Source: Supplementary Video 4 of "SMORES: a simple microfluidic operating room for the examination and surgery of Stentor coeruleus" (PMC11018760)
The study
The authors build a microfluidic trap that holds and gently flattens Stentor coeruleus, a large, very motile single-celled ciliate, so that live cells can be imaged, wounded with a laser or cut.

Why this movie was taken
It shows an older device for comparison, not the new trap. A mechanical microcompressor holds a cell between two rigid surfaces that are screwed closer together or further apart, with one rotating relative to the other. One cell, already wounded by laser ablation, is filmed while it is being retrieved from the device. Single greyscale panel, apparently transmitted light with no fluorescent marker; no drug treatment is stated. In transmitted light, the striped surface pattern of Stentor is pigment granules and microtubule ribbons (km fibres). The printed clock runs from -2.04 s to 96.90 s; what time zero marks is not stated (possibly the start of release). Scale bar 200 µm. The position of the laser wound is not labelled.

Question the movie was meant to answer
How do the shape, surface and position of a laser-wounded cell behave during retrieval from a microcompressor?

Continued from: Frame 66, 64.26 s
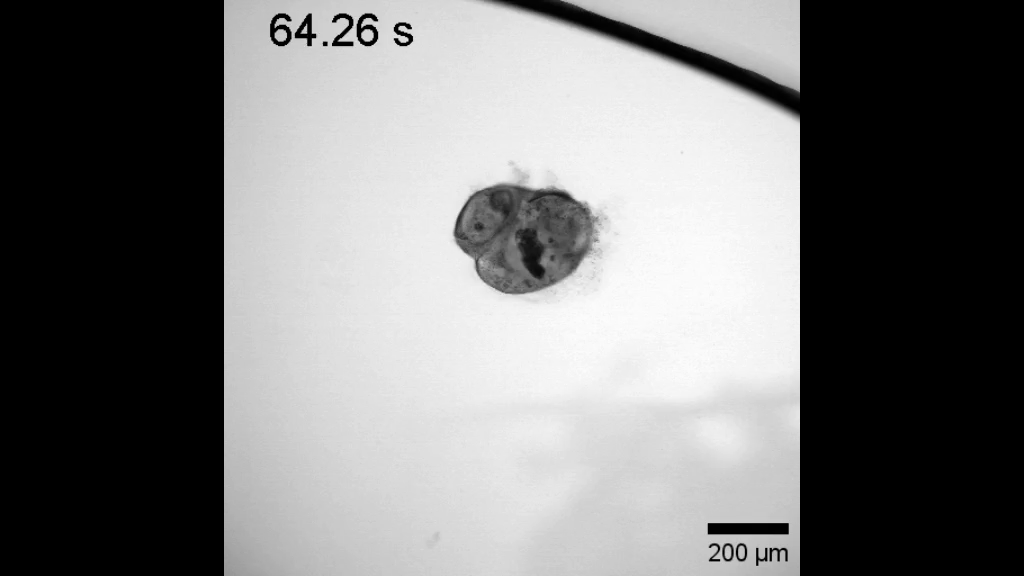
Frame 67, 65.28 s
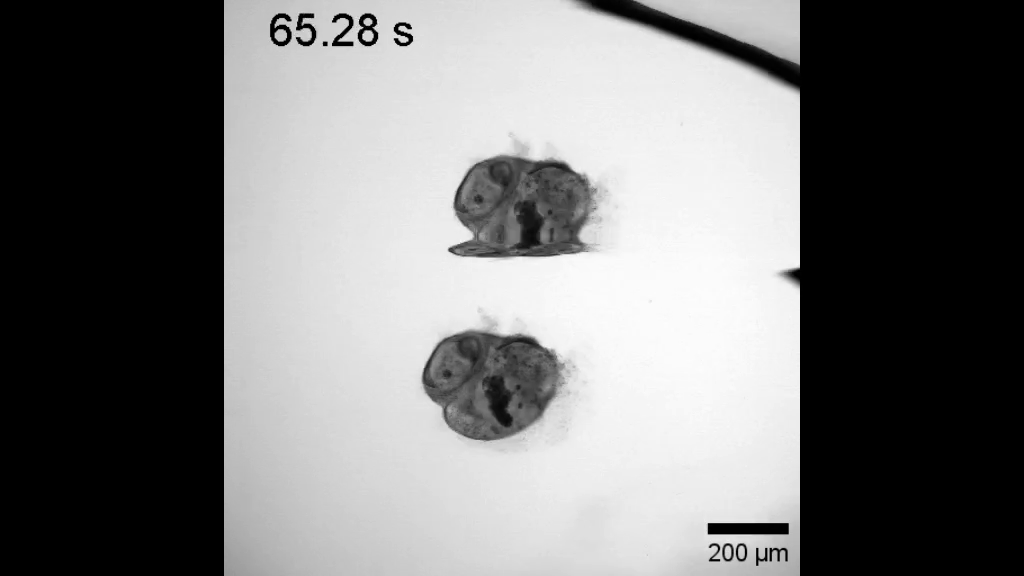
The cell stays a single, contracted body and has not divided, torn or been flattened. The apparent pair is one cell scanned twice during fast movement: both copies carry the same gullet, oral lobe, dark mass and surface tufts, and a nearby speck is duplicated with the same separation. The squashed base of one copy is therefore scan distortion, not a collapsing cortex.

The complete copy, about 340 by 270 µm, nearly matches the previous outline, so there is no sign of a new contraction or re-extension. Its similar size leaves open whether the slight flattening noted at 64.26 s was partly real recoil.

The speck shares the cell's shift, about 70 µm in one copy and 370 µm the opposite way in the other, so the stage or device is moving the cell, not its cilia. The tufts and grains keep their places beside the surface without trailing, favouring material held in mucus or co-moving fluid over a strong leak, though slow leakage remains possible.

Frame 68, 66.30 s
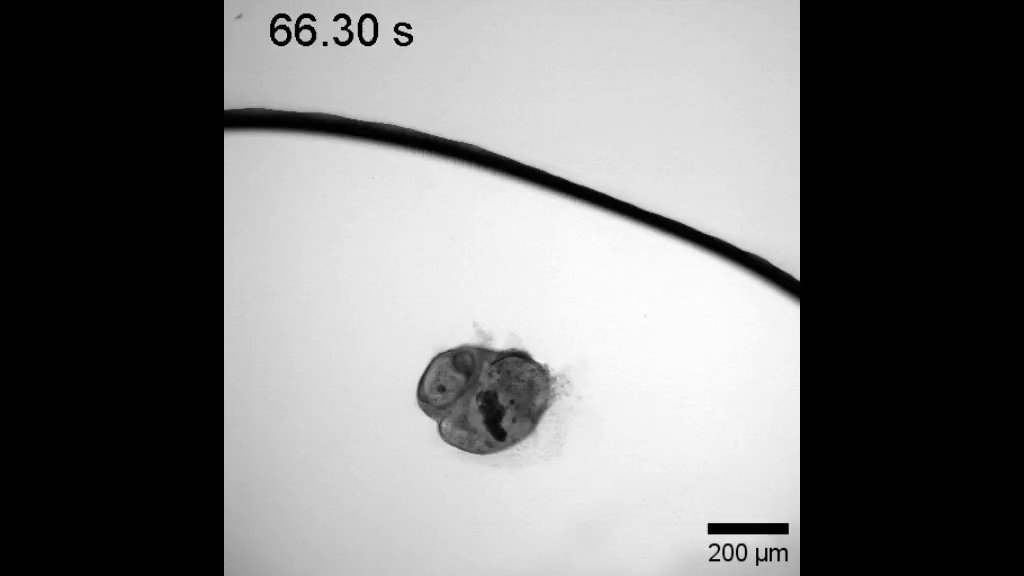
The cell makes no visible change in this second: it is still contracted and folded, about 345 by 270 µm, and now appears as one body, which confirms that the previous pair was a scan duplicate. The oral lobe stays bent beside the gullet, and the dark mass and round inclusions keep their places, so there is neither a new contraction nor re-extension. Sustained myoneme tension, residual confinement or wound damage could still be holding this shape.

The cell and a nearby speck shift together by only about 40 µm relative to the complete copy, so the displacement is passive. The dark boundary seems to have swept in, but its distance from the cell is roughly unchanged once each duplicate is matched to the boundary segment scanned with it. The plates therefore show no clear relative sliding here.

The tufts and flank grains ride along without visibly spreading, which again favours tethered mucus or shed pigment over brisk leakage, although a slow leak remains possible.

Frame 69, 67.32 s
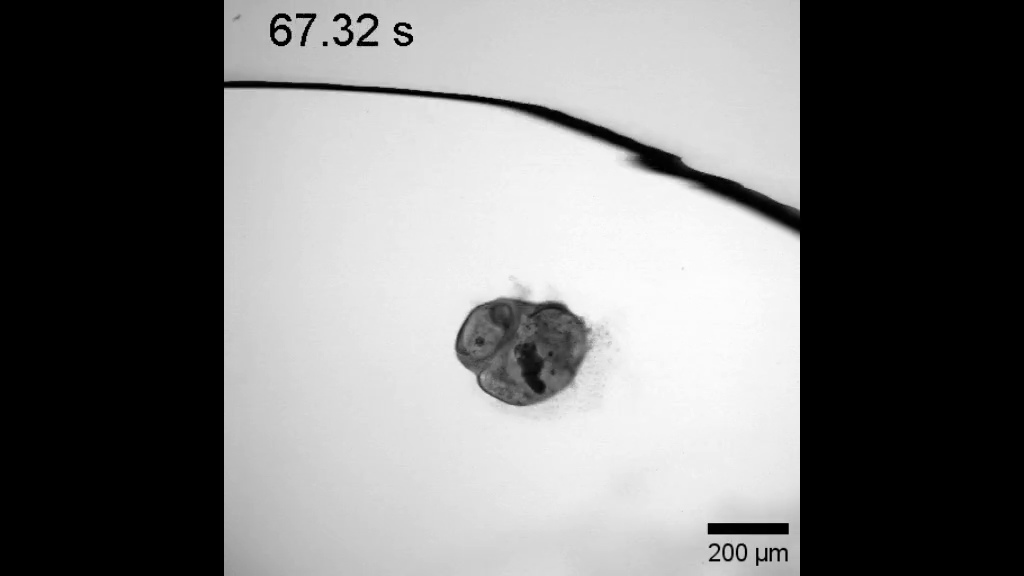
The cell makes no visible response to this second of transport. It stays contracted and folded at about 330 by 265 µm, within measurement error of its previous size. The oral lobe is still bent beside the gullet, and the dark mass and inclusions keep their places, so the cell shows neither a fresh myoneme contraction nor re-extension. This handling step was probably too gentle to trigger another contraction, or the cell is already near its shortest; the frames cannot separate these.

The cell and a nearby speck move together by about 150 µm, so the stage or device is carrying it rather than its cilia. The dark boundary largely keeps pace beside the cell; its thinning and step farther away are probably scan distortion, so they are not good evidence of plate sliding.

The tufts and flank grains keep their spacing from the surface without trailing. That again favours material held in mucus or co-moving fluid, though slow leakage remains possible.

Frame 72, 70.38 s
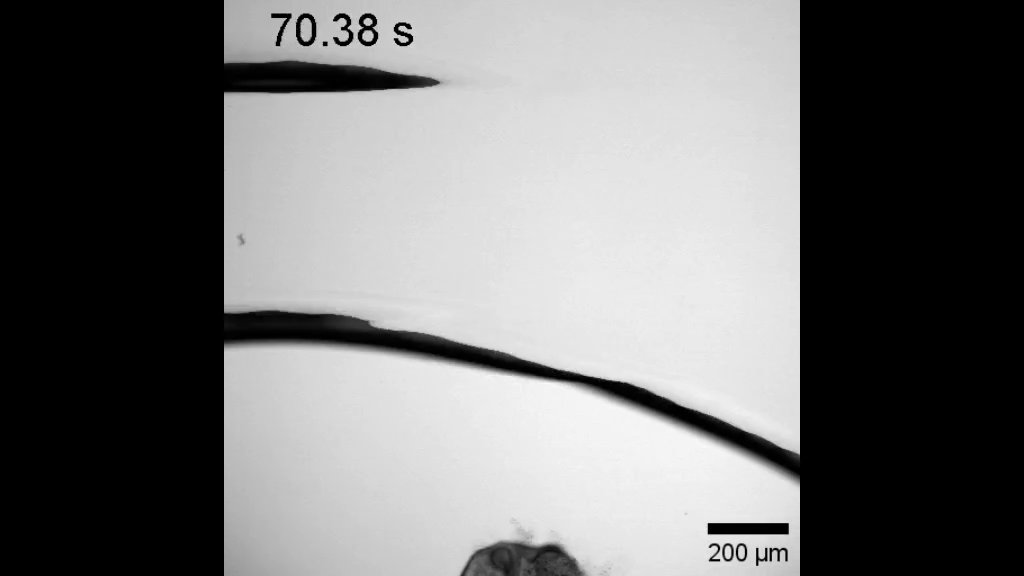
The cell stays contracted and folded through a quiet pause and then a large passive displacement, with no rapid contraction, re-extension or swimming. Its oral lobe, gullet, dark mass and inclusions keep their arrangement, but its length creeps down to about 330 by 69.36 s, more than 30 µm below its value at 62.22 s. The loss is at the posterior flank, which draws in while the oral end keeps its place. The cell is therefore still slowly compacting even when the field is quiet, probably through cortical recoil or a wound-related folding, and not merely holding a fixed shape.

By 70.38 s the cell has been carried about 600 µm and only its margin beside the gullet remains in view, so its full length and posterior cannot be judged. The nearest speck and the dark boundary move as far, so this is stage or device transport without clear plate sliding. The extra dark wedge sits where the boundary lay before, so it is probably a scan duplicate, not a second edge.

The tufts keep their spacing from the cortex even after this displacement, which favours tethered mucus or pigment over free leakage. The flank fringe is mostly out of view.

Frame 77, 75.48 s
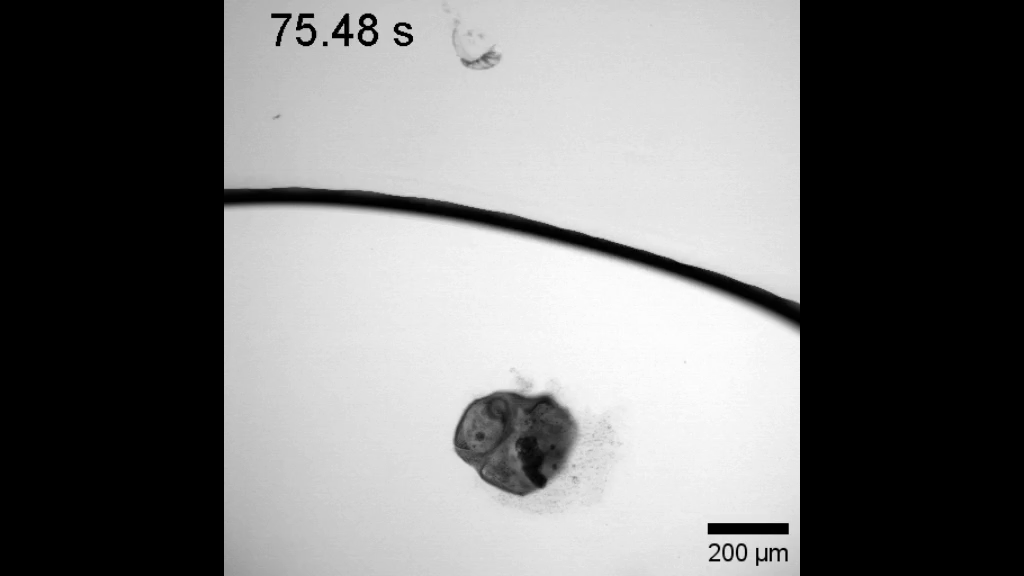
The cell re-enters view by 73.44 s still in one piece, contracted and folded, and measures about 310 by 265 µm at 75.48 s, with the oral lobe, gullet, dark mass and inclusions in place. The long dimension has gone from about 380 µm near 53 s to 330 µm at 69 s and 310 µm now, so slow compaction is real. Elastic recoil under sustained myoneme tension could drive it. Other wounded Stentor also fold around a one-sided wound over about 100 to 250 s, a response distinct from their rapid contraction (PMC8017755), but the wound here is not marked.

Grains now form a halo reaching about 100 µm from the flank and around the posterior. Its outer limit lies as far from the tufts as at 69.36 s, while the flank has drawn in by about 30 µm. The halo therefore widens because the cell retreats from it, which fits residue left on a surface better than an expanding cloud of leaked cytoplasm. It could be pigment, mucus or cytoplasm left behind.

The cell is carried about 380 µm with its surroundings, so this is transport. The extra dark wedge vanished by 71.40 s, confirming a scan duplicate. The faint curved fragment beyond the boundary is debris of unknown origin; nothing shows that it came from this cell.

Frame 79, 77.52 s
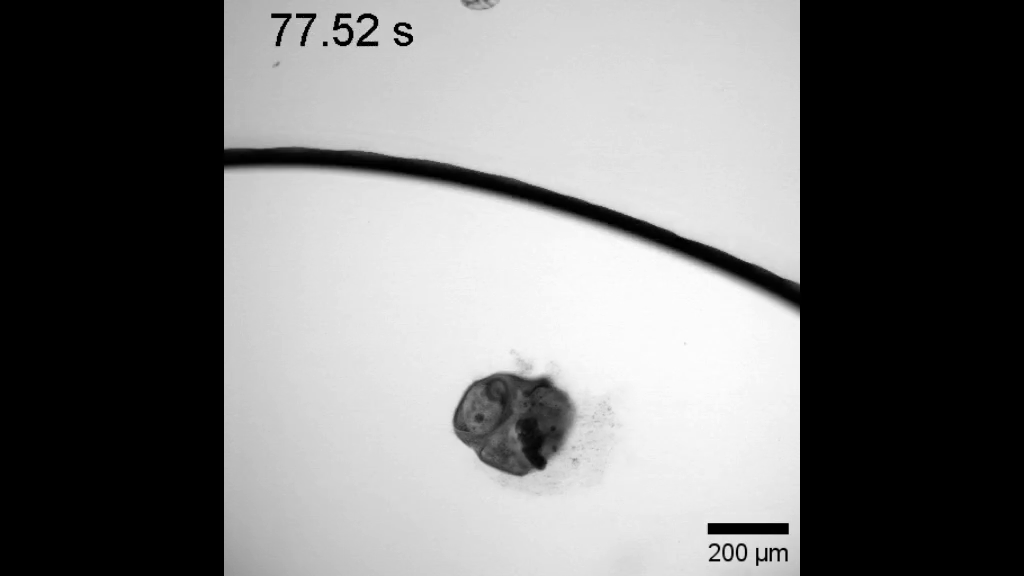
The cell shows no abrupt response to this small handling step: it remains contracted and folded at about 310 by 265 µm. It neither contracts rapidly again nor begins to re-extend. The oral lobe and gullet keep their arrangement, and the flank edge draws in by less than 10 µm. Small as that is, it brings the margin to the lower end of the dark mass, which now makes a slight bump in the outline. Sustained myoneme tension, or damage that prevents re-extension, could be holding the contracted shape.

The cell stays put through 76.50 s, then shifts about 45 µm with a nearby speck, so it is carried and does not swim. Debris beyond the boundary had already moved about 130 to 150 µm. The displacement changes smoothly across the field and even bends the boundary, so scan distortion explains it better than plate sliding.

The granular halo travels with the cell and keeps its reach. It looks slightly fainter, which could mean defocus or thinning. The lack of spread still favours residue on a surface over brisk leakage, without excluding a slow leak.

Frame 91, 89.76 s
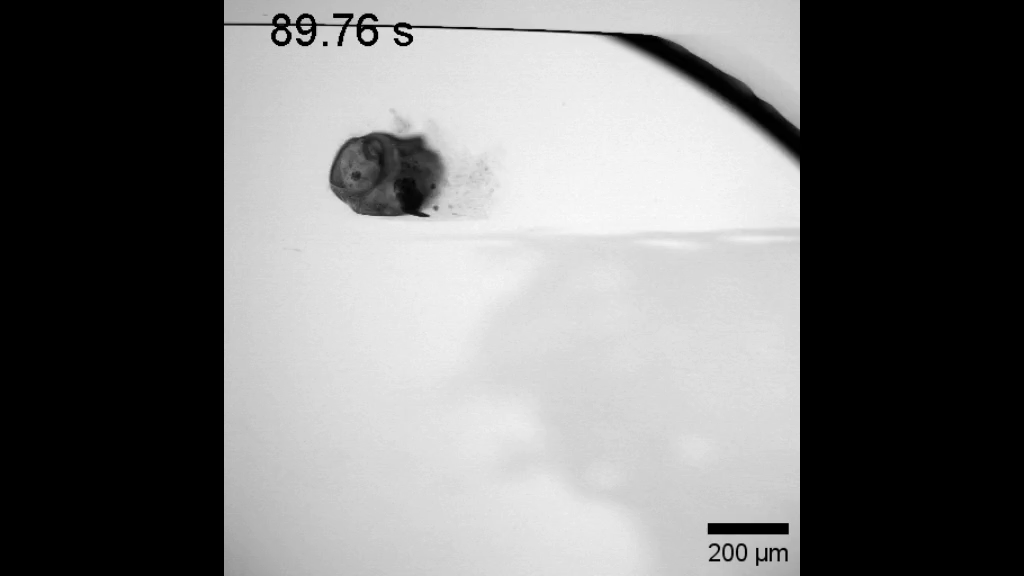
The cell stays contracted and folded through about ten quiet seconds, with no re-extension or swimming, while its posterior flank draws in further. By 87.72 s it is roughly 290 by 240 µm, which fits slow cortical recoil or a wound-related folding, although focus blurs the margin.

The end of the dark mass now projects clearly past the outline, but its tip has not moved: it keeps the same distance from the tufts and halo, within about 10 µm. The margin is therefore retreating past a stationary mass, and the cell is not visibly pushing it out. One of the two dark inclusions that have sat beside the mass since the start also comes to lie outside the outline as the margin passes it. The cell may be leaving contents stuck to a plate, perhaps through a breach, or a thin, faint sheet of cortex may still cover them.

The halo comes into focus when the cell blurs, and the reverse, so it lies at a different depth. Its fixed reach and streaky rows support residue left on a plate as the flattened cell shrank.

By 89.76 s the cell has been carried about 680 µm along with its halo. Its flattened lower edge and the drawn-out tip of the mass are scan distortion.

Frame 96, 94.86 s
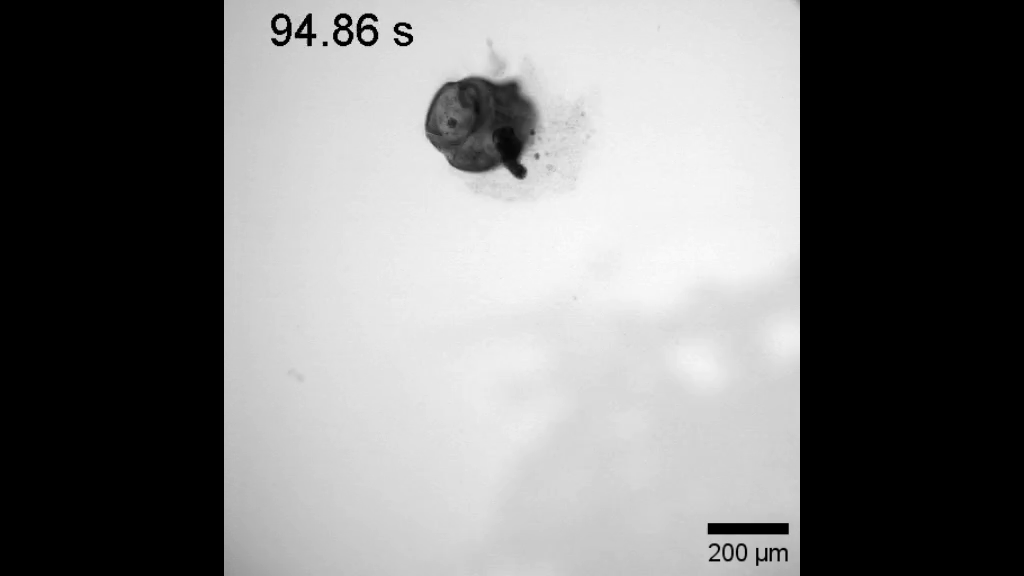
The cell is still contracted and folded at about 285 by 240 µm, slightly shorter than at 87.72 s, so slow compaction continues and re-extension has not begun. Its oral lobe, gullet and rounded lower margin are back in normal proportion, confirming that the flattened edge was scan distortion.

The dark mass projects beyond the posterior flank as a blunt rod reaching roughly 40 to 50 µm outside the outline, without the thin tip that the scan had drawn out. It keeps its place among the grains of the halo, so the margin has drawn back around it and the rod has not visibly been driven out. Both dark inclusions beside it now lie at or outside the margin. The cell has probably shrunk away from contents stuck to a plate, possibly through an unsealed breach; a thin cortical covering cannot be excluded. In other wounded Stentor, extruded cytoplasm can likewise stick to the substrate and remain behind as debris (PMC8017755).

The streaky halo now shows a curved outer limit. With the cell it spans about 420 by 310 µm, close to the cell's spread near 35 s, supporting a residue left by the shrinking cell over a leak.

The cell was largely out of view from 90.78 to 93.84 s and returned with halo, specks and background, so it was carried.

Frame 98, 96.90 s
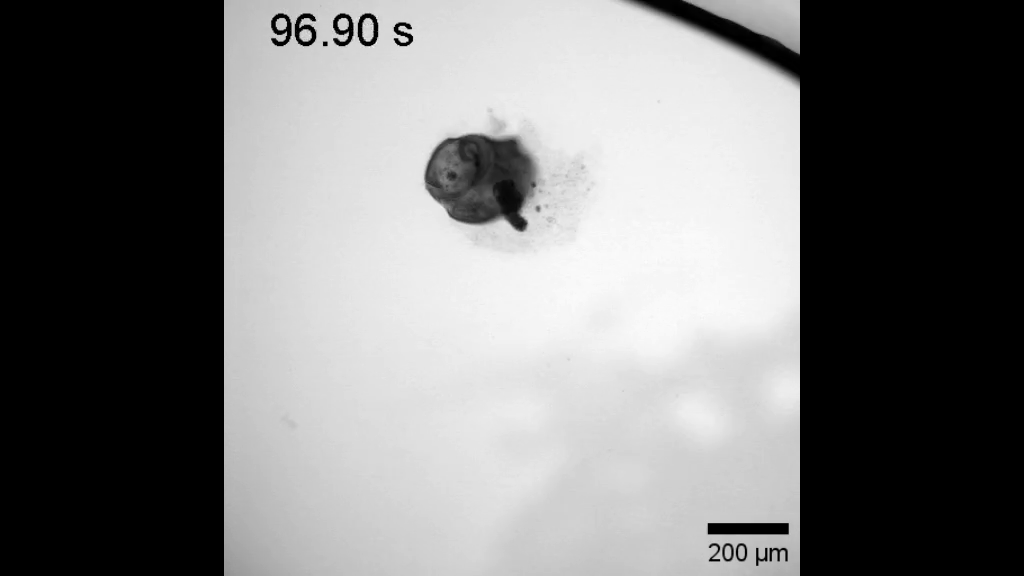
The cell ends this sequence still contracted and folded, with no re-extension, rapid contraction or swimming. Its length is about 280 µm and its width about 225 µm, against roughly 240 µm before it left view, so slow compaction has probably continued; some of the change since 94.86 s is scan distortion, because the spacing of surrounding tufts and specks also shifts. The cell, halo and dark boundary are carried together by roughly 130 to 180 µm, so this is transport without clear plate sliding.

The dark rod and the two inclusions beside it keep their places in the halo. This supports a margin that retreats past stationary contents, and gives no sign of expulsion. The halo keeps its grains and outer limit, again favouring residue left by the shrinking cell over brisk leakage. The inclusions began inside the body, so some of that residue may be cytoplasm.

Across the movie the cell's footprint fell from about 565 by 360 µm to near 280 by 225 µm, roughly a third of its first area. It stayed one body with a recognisable gullet and oral lobe, but its stripes became hard to follow and material was left outside. Whether the wound sealed or the cell survived is not shown, and its removal from the device is not seen.

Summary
Stentor is a single cell shaped by two opposed systems: calcium-triggered myonemes shorten it, while km fibres and cilia are known to help it extend again. At -2.04 s the compressed cell spans about 565 by 360 µm, with clear cortical stripes, a gullet and a tapered posterior. By 0.00 s the posterior has been drawn in and the cell is about 495 µm long but wider, with the same area, most likely by myoneme contraction between the plates. Bulges form beside the oral band. A slight lengthening at 24.48 s does not last.

From 29.58 to 39.78 s the cell compacts to about 395 by 295 µm, darkens and folds its oral lobe against the body, probably because the plates part and the cortex recoils under tension. It then holds at about 390 µm until about 51 s. Slow compaction follows, to about 280 by 225 µm by 96.90 s, mostly by retreat of the posterior flank. Granular material appears outside from 29.58 s. Its later outer limit matches the cell's outline near 35 s, so the halo is probably residue left on a surface as the cell drew back. From about 78 s the margin also retreats past one end of the dark mass. Large displacements are mostly stage or device transport, and no swimming is seen.

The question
The movie answers this partly. Shape is clear: the wounded cell contracts, then compacts and folds without lasting re-extension (-2.04, 29.58, 55.08, 96.90 s). Position is also fairly clear: specks, halo and background move with the cell, which at 70.38 s is carried almost out of view. The dark boundary does approach the cell by about 80 µm between 53 and 59 s, so the plates or the water edge moved then. The surface is less certain. The stripes become hard to follow, and material is left outside the flank, but focus and scan distortion limit the reading. The wound is unlabelled and there is no matched unwounded control; the unwounded cell compressed in the authors' cage trap (Supplementary Video 1) keeps turning and changing shape for three minutes, but in a different device. Damage from ablation therefore cannot be separated from damage by handling. Resealing, survival and final removal are not shown.

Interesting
1. The dark mass protrudes without moving. Its tip keeps its distance from the tufts and halo within about 10 to 15 µm from 53 s to the end, while the margin recedes past it. Retreat of the cell from stuck material therefore fits better than active expulsion; confidence is moderate. Whether it is food or damaged cytoplasm is unknown. Fluorescent food and a membrane dye, imaged in depth, could tell.

2. Two dark inclusions beside the mass can be followed from inside the body in the first seconds to the margin or outside it by 94.86 s. The retreating cell may have left cytoplasm behind through a breach, as wounded Stentor can leave extruded cytoplasm stuck to the substrate (PMC8017755), or a thin unseen sheet may still cover them. I am fairly confident of the change in position, but not of a breach. A cytoplasmic dye and an impermeant dye would test this.

3. The cell stays contracted, and keeps folding slowly, for over a minute even during quiet intervals. Sustained calcium entry, km-fibre damage or confinement could explain it. So could a wound response: other wounded Stentor fold around a one-sided wound over about 100 to 250 s (PMC8017755). The failure to extend is clear, the cause is not. Calcium imaging and compressed, unwounded controls followed after release would separate these.

